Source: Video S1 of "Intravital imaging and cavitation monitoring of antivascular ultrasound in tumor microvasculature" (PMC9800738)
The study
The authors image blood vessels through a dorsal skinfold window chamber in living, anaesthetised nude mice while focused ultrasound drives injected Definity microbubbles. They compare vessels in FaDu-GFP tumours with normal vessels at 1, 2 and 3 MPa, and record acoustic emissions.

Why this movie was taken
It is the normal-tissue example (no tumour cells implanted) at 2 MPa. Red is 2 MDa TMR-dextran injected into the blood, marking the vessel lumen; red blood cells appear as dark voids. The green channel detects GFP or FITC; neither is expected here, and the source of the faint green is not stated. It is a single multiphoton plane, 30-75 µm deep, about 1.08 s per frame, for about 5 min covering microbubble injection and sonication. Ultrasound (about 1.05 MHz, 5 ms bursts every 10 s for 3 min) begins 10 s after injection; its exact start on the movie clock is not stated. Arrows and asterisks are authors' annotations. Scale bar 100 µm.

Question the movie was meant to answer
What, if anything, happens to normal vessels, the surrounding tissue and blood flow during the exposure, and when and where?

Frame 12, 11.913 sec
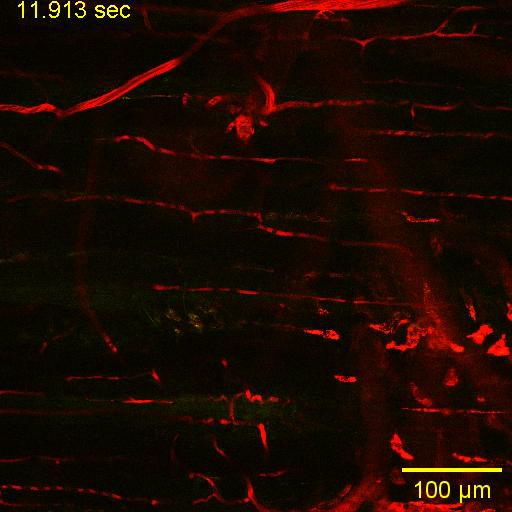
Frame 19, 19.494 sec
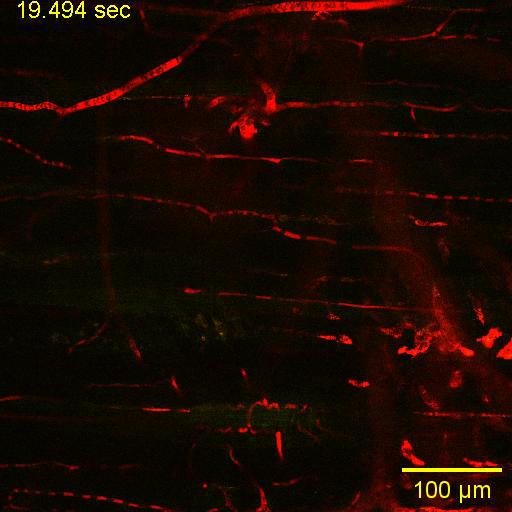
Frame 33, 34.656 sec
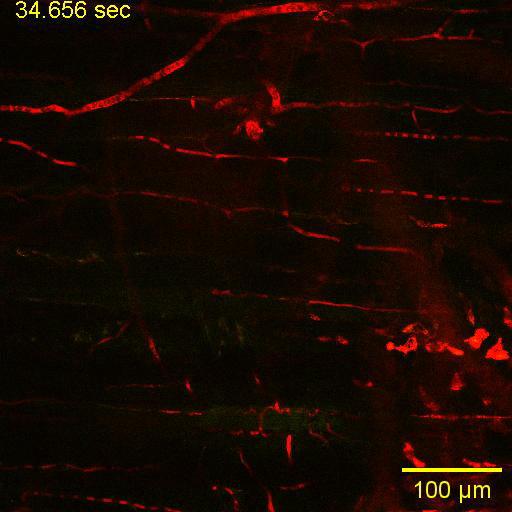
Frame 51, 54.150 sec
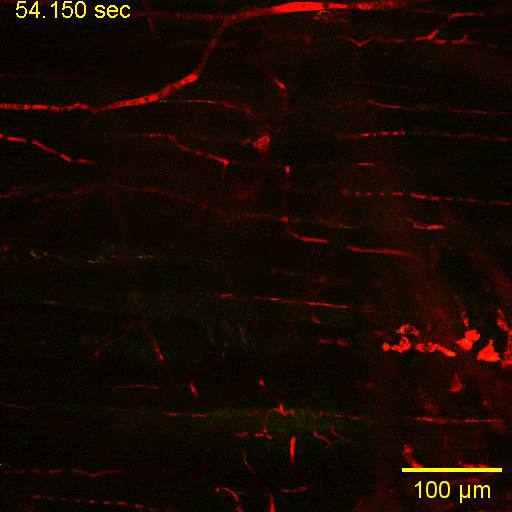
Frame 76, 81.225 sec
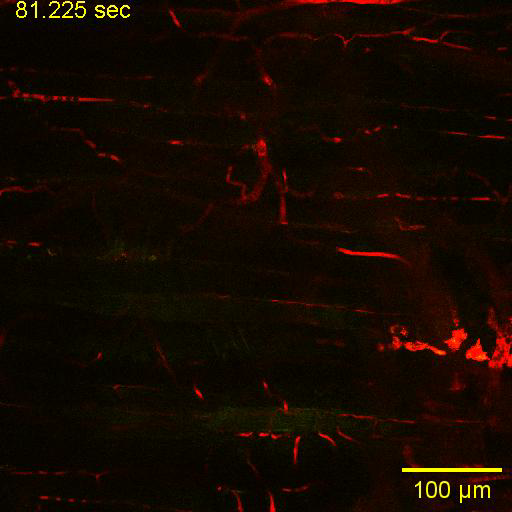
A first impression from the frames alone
Sustained one-axis shortening of the tissue that appears to outlast the bursts. Seen: structures at opposite ends of the bed move toward the middle along the capillary axis from seconds after the jolt until about 230-240 s, while the junction hardly moves. The notes estimate about one third shortening. If bursts ended near 190 s, shortening continued for some 40 s more. Inference: mount drift or a steady acoustic push would not converge two sides on a fixed centre. A slow muscle contracture, perhaps from calcium entry after cavitation injury, or recoil of stretched window skin, would. If muscle shortens this much, it could itself squeeze vessels and contribute to stasis.

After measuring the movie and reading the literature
Normal tissue shortens along its capillaries during ultrasound
In one movie of a normal mouse skin window, most of the imaged tissue slowly shortened by about a quarter along its capillaries while ultrasound drove injected microbubbles, kept shortening for about a minute after the scheduled last burst, and did not relax; whether muscle contraction caused it is untested.

The tests that would prove muscle contraction could not be run: sarcomeres are not resolved, and there is no depth stack, bubble-free scan or muscle blocker. What follows is a measured movement with an inferred cause.

The tissue shortens. Strain summed over image blocks took the field to about 0.73 of its length along the capillaries, while the cross direction stayed at 1.02. The method recovered artificial compressions. Six of eight overlapping bands shortened, by 19% to 45%; the two lowest hardly changed. The fixed point moves with row and is not the junction. Scanner or mount drift would not spare the lowest rows. The amounts are approximate because new planes come into view.

The link to ultrasound is moderate. Four line jolts fit a clock of about 10 s beginning near 11.5 s. Shortening was about four times faster after the first jolt than before it, but it had already begun before. It rose at two of three later visible jolts, one of these rises starting a frame early, and averaging over all bursts shows nothing. With 18 bursts the last falls near 181 s by schedule; shortening continued to about 250 s and did not reverse.

One of five other movies repeats it clearly. Video 2 (3 MPa, tumour) was still beforehand, then shortened 17.5% near its vessel axis and stopped near 250 s. Video 7 (1 MPa) drifted by 6%. Videos 3, 5 and 8 did not shorten. This is the only normal-tissue movie I had, so I make no claim about normal tissue in general.

Slow contracture of muscle fibres, triggered or speeded by bubble activity, explains most: one axis, differences between bands, no relaxation, and wavy later capillaries (by eye). I put it at about 0.5. Recoil of stretched tissue and depth change are real rivals; pre-jolt shortening favours the first, and the missing cross-axis widening and changing plane favour the second. Calcium entry and squeezing of vessels are untested.

The authors describe deformation 'or vasospasm' here and tissue motion that does not fully relax for some frames, leaving its origin open. Figure 2 counts deformed vessels but not strain; other figures were not opened. What remains new is the measured one-axis strain, its band differences and its persistence. Injury to heart muscle cells by bubble-driven ultrasound is known, as is hypercontraction after membrane damage (abstract). My limited searches found no live case in skeletal muscle, so I call it a new case of a known kind.

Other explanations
(a) Passive recoil or settling of stretched tissue, perhaps loosened by the jolt: about 0.2. For: present before the jolt, slows, never relaxes, no steady burst effect. Against: lowest 2 of 8 bands do not shorten; speed-up at frame 140; late start in Video 2.
(b) Tilt or depth change through slanting structures: about 0.2 as main cause, and certainly adds to the amount. For: large plane change, no cross-axis widening. Against: consistent strain between nearby frames (correlation about 0.95) over about 110-215 blocks at most steps; green patches also move inward (by eye).
(c) Nerve or direct pulse-driven contraction without injury: about 0.08. Against: no repeated twitch and relaxation.
(d) Scanner or mount drift: about 0.02. It would affect all rows alike; the lowest rows do not shorten.
(e) Vasospasm alone (authors' word): would not by itself displace the whole tissue field; not tested separately.

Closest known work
Nearest opened: PMC9800738 (source). Same movie; reports deformation and incompletely relaxed motion. Left as new: the measured one-axis strain, its differences between bands, and its persistence to about 250 s.
PMC4183070 (opened by keyword): bubble-driven ultrasound gives premature complexes and lethal cardiomyocyte injury in rat heart; differs in muscle type, and no sustained shortening in passages read.
PMC10405856 (opened by keyword): vascular shutdown review; proposes vasospasm; muscle shortening not in passages read.
Not opened, abstracts only: PMC10499977 (venom membrane damage, calcium influx, skeletal fibre hypercontraction), PMC12325465 (cardiomyocyte hypercontracture), PMC10945333 (high-speed bubble imaging in chick membrane).

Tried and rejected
Capillary length/chord: 1.25-1.35 late against 1.05-1.25 early, but paths snapped to wrong vessels and the late values show no clean trend, so not used. Vessel width as a scan-gain test: no usable profiles. Sarcomere peak in green: largest peak only 1.55 times background, not convincing. Strain folded on burst phase: no effect in this movie or Video 2. First block-matching script returned nothing. Not run: blood-flow link, depth stack, bubble-free scan of the same plane (made by the authors, not supplied).

